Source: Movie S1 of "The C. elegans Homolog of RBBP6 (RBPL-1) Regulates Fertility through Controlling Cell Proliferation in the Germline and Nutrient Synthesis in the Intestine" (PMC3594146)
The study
The authors study RBPL-1 (gene rbpl-1, also called tag-214), the only C. elegans homolog of the mammalian protein RBBP6. They silence the gene by feeding RNAi, examine the worms, and use a GFP-tagged RBPL-1 to see where and when the protein is present.

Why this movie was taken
It is part of the description of tagged RBPL-1 in living embryos; no RNAi treatment is mentioned for it. Worms carrying RBPL-1::GFP under the rbpl-1 promoter were crossed with strain OD95, which supplies GFP-labelled plasma membranes and mCherry-labelled histone H2B. Green therefore reports two things, the cell membranes and RBPL-1; red reports histone H2B, marking nuclei and chromosomes. A single two-colour panel shows one multicellular embryo, filmed by spinning-disk confocal microscopy. There are 40 frames; the frame interval, total duration, embryo stage, and scale are not given for this movie, and no clock or scale bar is visible in the first and last frames.

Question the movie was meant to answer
Where is the RBPL-1 signal in the cells of a developing embryo, and does it change over time relative to the histone signal?

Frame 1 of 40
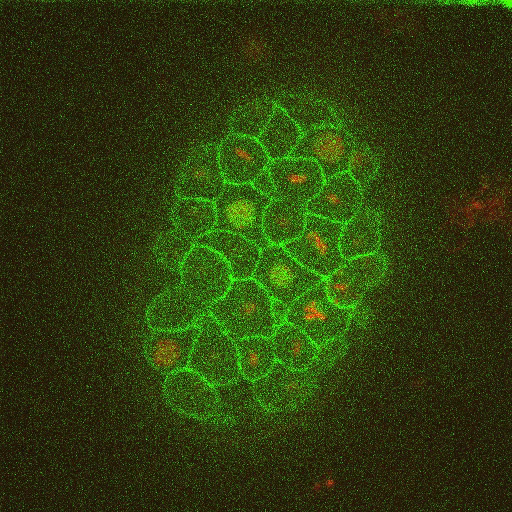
This C. elegans embryo is a packed ball of cleaving blastomeres, roughly thirty of which are cut by this optical plane. Its lineages divide in near-synchronous waves, alternating rapid interphases with mitosis. RBPL-1 is the worm's RBBP6 homolog; mammalian RBBP6 has a RING domain, binds p53 and Rb, works in pre-mRNA 3′-end processing (PMC8887125), and has been reported on chromosomes during mitosis, although its p53- and Rb-binding regions are not recognisable in the worm protein (PMC1360078). Work on chromatin or nascent RNA requires access to the nucleus, so the movie asks where RBPL-1 sits and whether it stays with the chromosomes through division. GFP outlines at cell borders are the membrane marker, so only GFP inside cells can inform on RBPL-1, over whatever background is present.

The embryo is caught in a mitotic wave. Many cells hold H2B in compact bars or clumps. The larger bars and irregular masses fit prometaphase or metaphase; the smaller clumps could equally be late-anaphase or telophase sets. GFP is not enriched on any of them. Two central cells instead have round, apparently interphase nuclei filled with GFP, placing RBPL-1 in the nucleoplasm. Two peripheral nuclei are also round and hold at least as much H2B, but only about a third of the central pair's excess of GFP over cytoplasm; they may be at another cell-cycle stage, such as approaching mitosis, or belong to another lineage. RBPL-1 probably disperses when the nuclear envelope breaks down, but one frame cannot show that. Cells lacking nuclear signal may simply be sectioned off-centre.

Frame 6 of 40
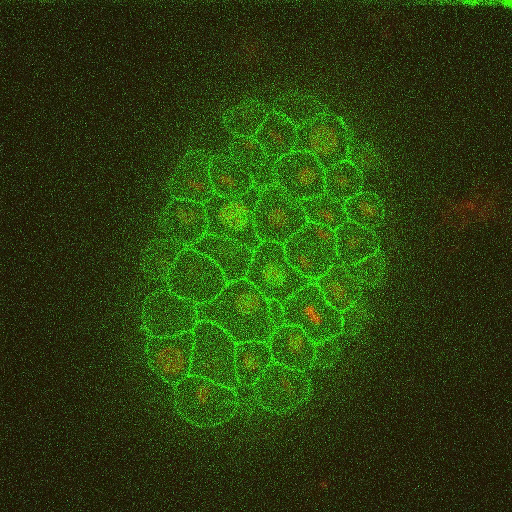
The mitotic wave is resolving, and daughter cells are rebuilding nuclei that take up RBPL-1. In several cells, including the large one just below the central interphase pair and two smaller neighbours, small compact H2B masses have expanded into rounder nuclei while GFP rose over them. That timing fits nuclear import through a re-formed envelope as chromatin decondenses, although the envelope is not labelled.

Other cells are still passing through mitosis. Near the upper end, two cells split their bars into two H2B masses within the first two or three frames, and membranes then close between them. Further in, a third cell holds a sharp plate for several frames before separating it, while its neighbour gathers irregular chromosomes into a plate and stays there. GFP is not enriched on the chromosomes at any of these steps, so RBPL-1 does not visibly accumulate on them through alignment and segregation. The two central interphase nuclei keep their GFP, while the lower GFP-poor peripheral nucleus remains round, giving no sign yet of mitotic entry.

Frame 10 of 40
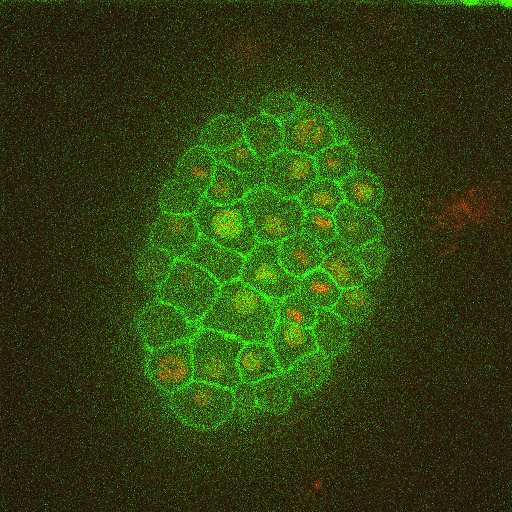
The two dividing cells finish splitting their cytoplasm, while the older daughters go on refilling their nuclei with RBPL-1. The cell that was holding its plate pulls it into two H2B masses within one frame, and a membrane then closes between them. Its neighbour, already in anaphase, also gains a partition. Most of these new daughters' chromatin is still compact, with no clear GFP enrichment, whereas slightly older daughters nearby have broader nuclei and rising GFP. RBPL-1 return therefore trails chromosome segregation, probably waiting for a sealed envelope and working nuclear import.

The two GFP-poor peripheral nuclei now look mottled, as if chromosomes are condensing in prophase; this supports my early guess that they were approaching mitosis. The lower central cell is entering mitosis too: its H2B has drawn into clumps and a curved strand, yet GFP still fills the space around them well above the cytoplasm. RBPL-1 therefore stays nuclear while chromosomes condense, as expected if the envelope is still intact. The upper central nucleus stays round and GFP-rich, though its H2B is also turning coarse, so the cycles here are clearly staggered.

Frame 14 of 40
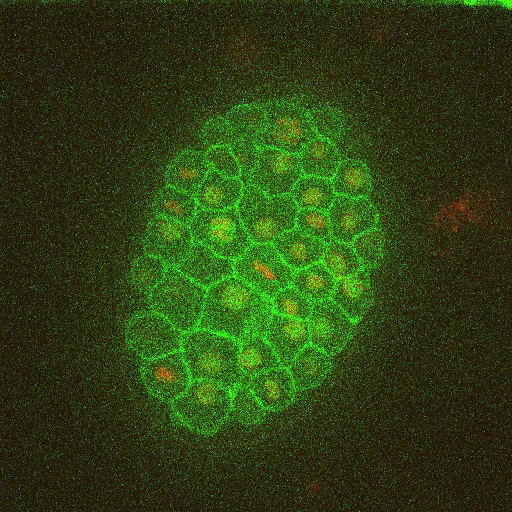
The lower central cell completes its entry into mitosis and loses its nuclear RBPL-1, following within a single cell the loss I could only guess at in frame 1. GFP over its clumped chromatin falls toward the cytoplasmic level within about two frames, just as the chromosomes draw into a sharp plate, and the plate is then held without separating. The loss thus comes with alignment, after condensation was already advanced, which is when envelope breakdown would be expected. GFP in the same cell's cytoplasm edges up by about a tenth as the nucleus empties, which fits release better than destruction; the change is small, though, and destruction is not excluded.

The opposite happens in the recently divided daughters: their compact chromatin broadens and GFP rises over it within a few frames, no longer than this cell's plate is held. Such recovery favours re-import of existing protein over new synthesis and GFP maturation, although without a clock this is only a comparison of frames. The lower GFP-poor peripheral nucleus also condenses from mottled to a compact mass, supporting prophase; the upper one remains mottled. The upper central nucleus stays GFP-rich.

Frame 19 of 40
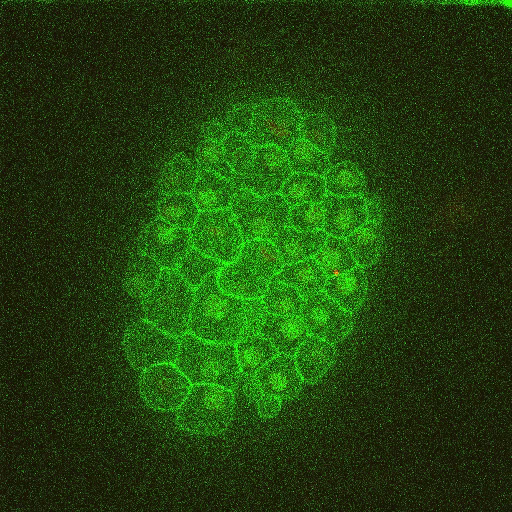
The upper central cell, the last of the original interphase pair, now enters mitosis and repeats its neighbour's loss of nuclear RBPL-1. Its GFP-rich nucleus first shows clumped H2B, which gathers into a plate within about two frames, and GFP over the chromosomes falls to the cytoplasmic level. A second cell doing this in the same order strengthens the case for release at envelope breakdown, though degradation remains possible.

The lower central cell, after holding its plate for several frames, separates its chromosomes abruptly, probably as cohesin is cleaved. The two H2B masses move apart and the cell elongates, with no completed partition and no GFP enrichment at either mass. The lower peripheral cell rounds around condensed chromatin, without visible segregation.

H2B fades everywhere, including in material outside the embryo, so this is an imaging change, not chromatin loss. Interphase nuclei keep their GFP despite it, arguing against H2B bleed-through as its source.

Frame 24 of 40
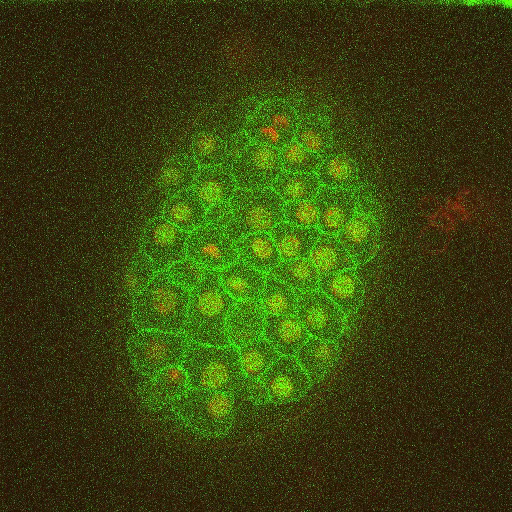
The lower central cell completes a full RBPL-1 cycle: after losing nuclear GFP at mitosis, it splits and its daughters take the protein back. A membrane closes between its two H2B masses. The compact chromatin then rounds up within two to three frames, with GFP rising over it, about five or six frames after its chromosomes separated. The upper daughter's nucleus looks larger and fuller, which could be real asymmetry or an off-centre section through its sister.

The upper central cell follows. Its plate gives way to a compact H2B mass displaced to one side, with GFP only beginning to rise; the sister mass is probably out of plane. In the upper peripheral cell, mottled chromatin aligns into a plate, holds, then separates into two masses, confirming the prophase reading. GFP is not enriched on either mass. The lower peripheral cell probably divides as well: its plate gives way to a small compact H2B mass pressed to one side, and the rounded cell's outline shrinks in this plane to less than half its area, as expected if its other daughter lies at another depth.

H2B brightens in the embryo and in outside material together, so imaging, not chromatin, explains the stronger nuclear overlap. Two large cells on the left flank now show round nuclei with ordinary H2B but only about half the usual GFP, possibly nearing mitosis or newly in focus.

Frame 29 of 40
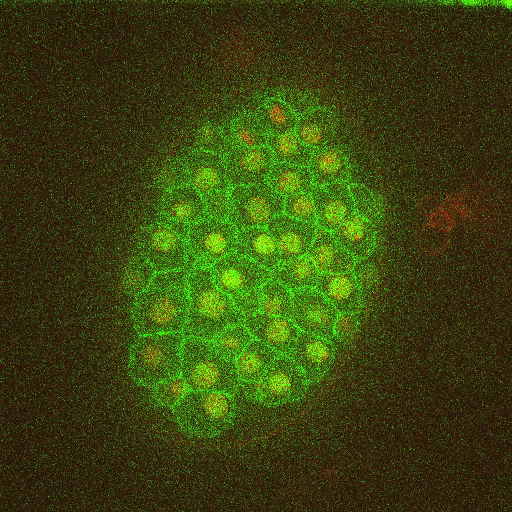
The embryo has largely passed out of its mitotic wave, and the last central daughters are reloading their nuclei with RBPL-1. The visible daughter of the upper central cell repeats the return: its compact H2B mass first gains GFP at its edge, then rounds into a GFP-filled nucleus within about three frames. The smaller nucleus of the lower central pair also expands and becomes the most GFP-rich in this plane, so the earlier difference between sisters was probably a lag or an off-centre section, not a lasting asymmetry. These young nuclei outshine many older ones, perhaps because import packs RBPL-1 into a still-small volume.

In the upper peripheral cell, the two H2B masses move well apart but stay compact and GFP-poor, again showing that segregation alone does not bring RBPL-1 back.

The two left-flank nuclei remain round without condensing, weakening my suggestion of imminent mitosis; lineage or focus may explain their low GFP. Below them, the lower peripheral cell now persists as a much smaller cell, probably one daughter of its division. Its H2B dims, probably by leaving the plane, and returns by the last frame as a small mass with little GFP.

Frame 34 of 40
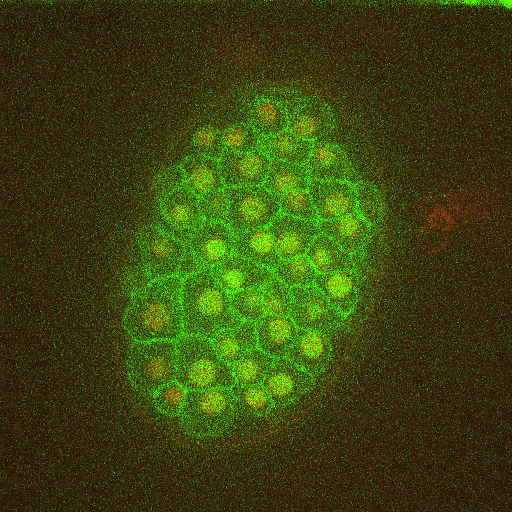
The upper peripheral cell completes its division cycle, and its two daughters rebuild nuclei and begin to take RBPL-1 back. Their H2B stays compact for about three frames, then broadens into round nuclei as GFP rises over it. This is a third lineage returning RBPL-1 only as chromatin decondenses, again as expected if import waits for a new envelope. Refilling looks slower here than in the central daughters, taking about eight frames from chromosome separation where those took five or six, and both nuclei stay relatively poor in GFP, as their mother's was. That hints at a lineage difference in RBPL-1 level or import, though an edge position could also weaken GFP.

Elsewhere, no plate or segregating chromosomes are visible, and most cells hold round, GFP-filled nuclei. The left-flank pair stays uncondensed, further weakening my earlier idea of imminent mitosis. The small daughter below it keeps a compact, H2B-bright nucleus with almost no GFP above the cytoplasm. The smaller nucleus above the pair abruptly shrinks and loses GFP in the last frame, which could be mitotic entry or movement out of focus. Several other nuclei appear or fade without condensing, probably as cells shift through the plane.

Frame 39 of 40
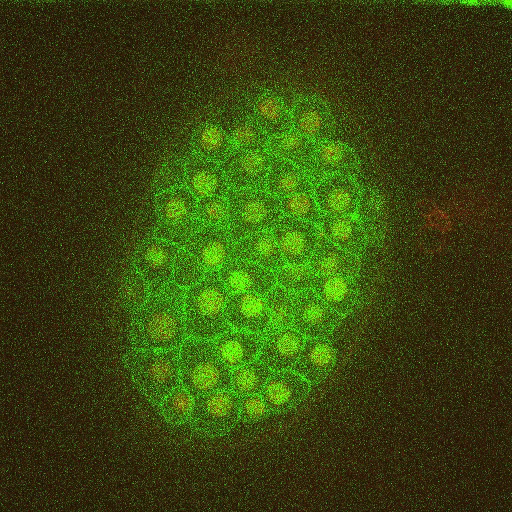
The embryo stays between mitotic waves, and RBPL-1 remains mainly nuclear in almost every sectioned cell. Without a metaphase plate or separating chromosomes in this plane, no nucleus visibly loses the protein to mitosis. Several central and lower nuclei instead round up and gain GFP over a few frames. Continued import could explain this, but nearby nuclei fade without condensing, so some of the gain probably comes from cells shifting into focus.

The small nucleus above the left-flank pair returns as a round, GFP-containing nucleus without a visible division, so its loss in frame 34 was most likely focal drift, not mitotic entry. Near the upper end, a small H2B-rich nucleus also expands and fills with GFP, which weakens the idea that upper peripheral cells are lastingly poor in RBPL-1.

The left-flank pair remains round at roughly half the usual GFP, so its low signal is not a brief step into mitosis. The small cell below it is the clearer exception. Although probably the daughter of a division some fifteen frames ago, it still has a compact, H2B-bright nucleus with GFP close to the cytoplasmic level, whereas other daughters refilled in about five to eight frames. Its lineage may express or import less RBPL-1, or its chromatin may be slow to decondense; depth could add to the effect, and lineage tracing could separate these.

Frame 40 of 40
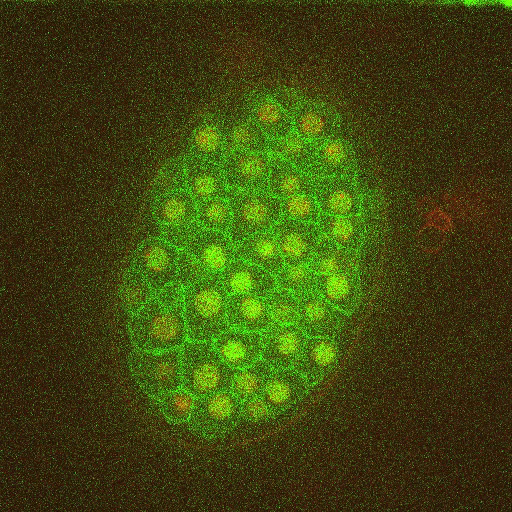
The embryo remains between mitotic waves, and RBPL-1 stays concentrated in interphase nuclei. No nucleus in this plane clearly condenses, divides or loses the protein in this single-frame step; small differences in nuclear size and GFP are no larger than expected from noise and slight shifts in focus. The small H2B-rich nucleus below the left-flank pair looks somewhat more compact, but one frame cannot establish mitotic entry. The larger left-flank nucleus does hold some GFP, so its lineage is at most low in RBPL-1, not lacking it.

Across the movie, RBPL-1 overlaps H2B in interphase, is not enriched on aligned or separating chromosomes, and returns as daughter chromatin decondenses. This fits a nucleoplasmic protein released at envelope breakdown and then re-imported, although the envelope was unlabelled and degradation with resynthesis was not tested. Nuclear residence is compatible with RBBP6-like roles in RNA processing or transcription, but localization alone cannot show which.

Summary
RBPL-1 behaves as a nuclear protein that leaves the chromosomes at mitosis and returns as daughters rebuild their nuclei. Only frame numbers are available, not minutes. At frame 1 most sectioned cells with visible H2B hold compact chromatin without GFP enrichment, while two central interphase nuclei are GFP-filled. Through frames 6–10, daughters decondense their chromatin and regain GFP. The two central cells divide later. In the lower one GFP stays nuclear while chromosomes condense (frames 7–10), then falls within about two frames as the plate forms at frame 12; chromosomes separate at frame 17. The upper one forms its plate at frame 16. Visible daughters regain GFP about five or six frames after separation and are full by frames 24–29. An upper peripheral cell separates its chromosomes at frame 24, and its daughters refill from about frame 32. From frame 34 to 40 the plane contains no plate or anaphase, and most sectioned nuclei hold RBPL-1. The likely mechanism is release at envelope breakdown, mixing into cytoplasm, then re-import through a new envelope. Refilling lasts about as many frames as a plate is held, which favours re-import over new synthesis. The envelope is unlabelled, so degradation and resynthesis remain possible.

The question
The movie answers the descriptive question clearly, but mechanism only partly. RBPL-1 fills interphase nuclei, overlapping H2B (frames 24, 34 and 40). It is not enriched on condensed, aligned or separating chromosomes (frames 1, 10, 14, 19 and 24), so the overlap is cell-cycle dependent. H2B stays on chromatin throughout, whereas nuclear RBPL-1 survives condensation, disappears by the plate stage and returns after segregation, as chromatin decondenses (frames 7–14, 24–34). Bright H2B plates without GFP, and GFP that persists when H2B signal briefly fades (frames 18–21), argue against simple bleed-through. Mammalian RBBP6, by contrast, is reported to localise strongly to mitotic chromosomes (PMC1360078). A low chromosome-bound pool cannot be excluded here, because noise and cytoplasmic background would hide it, and membranes share the GFP channel.

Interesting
First, the two central cells divide later than most neighbours, and some of their descendants are among the most GFP-rich nuclei (frames 25–40). They could be the endoderm precursors Ea and Ep, which ingress first and have a cycle of about 40 minutes against 22–24 in their MS cousins (PMC4152275). The delay is clear; identity is a guess, and depth affects brightness. Lineage tracing with an END-1 or ELT-2 reporter would test it.

Second, a lower peripheral cell that was already poor in nuclear RBPL-1 appears to divide around frames 20–24, and its small visible daughter stays H2B-bright with GFP near the cytoplasmic level through frame 38. This could reflect slow decondensation or lineage-specific expression, possibly a germline precursor, since PIE-1 represses transcription in the P lineage until P4 divides (PMC11631511). Confidence is low; its sister is out of plane and depth is an alternative. Full z-stacks with a P-granule marker would test it.

Third, GFP takes about eight frames after separation to refill the upper peripheral daughters, against five or six in the central ones (frames 17–32). Import rate or RBPL-1 supply may differ between lineages. Confidence is low, with two daughters at the embryo's edge. Timed z-stacks with a nuclear-envelope marker, an NLS reporter and photoconvertible RBPL-1 would separate import from synthesis.

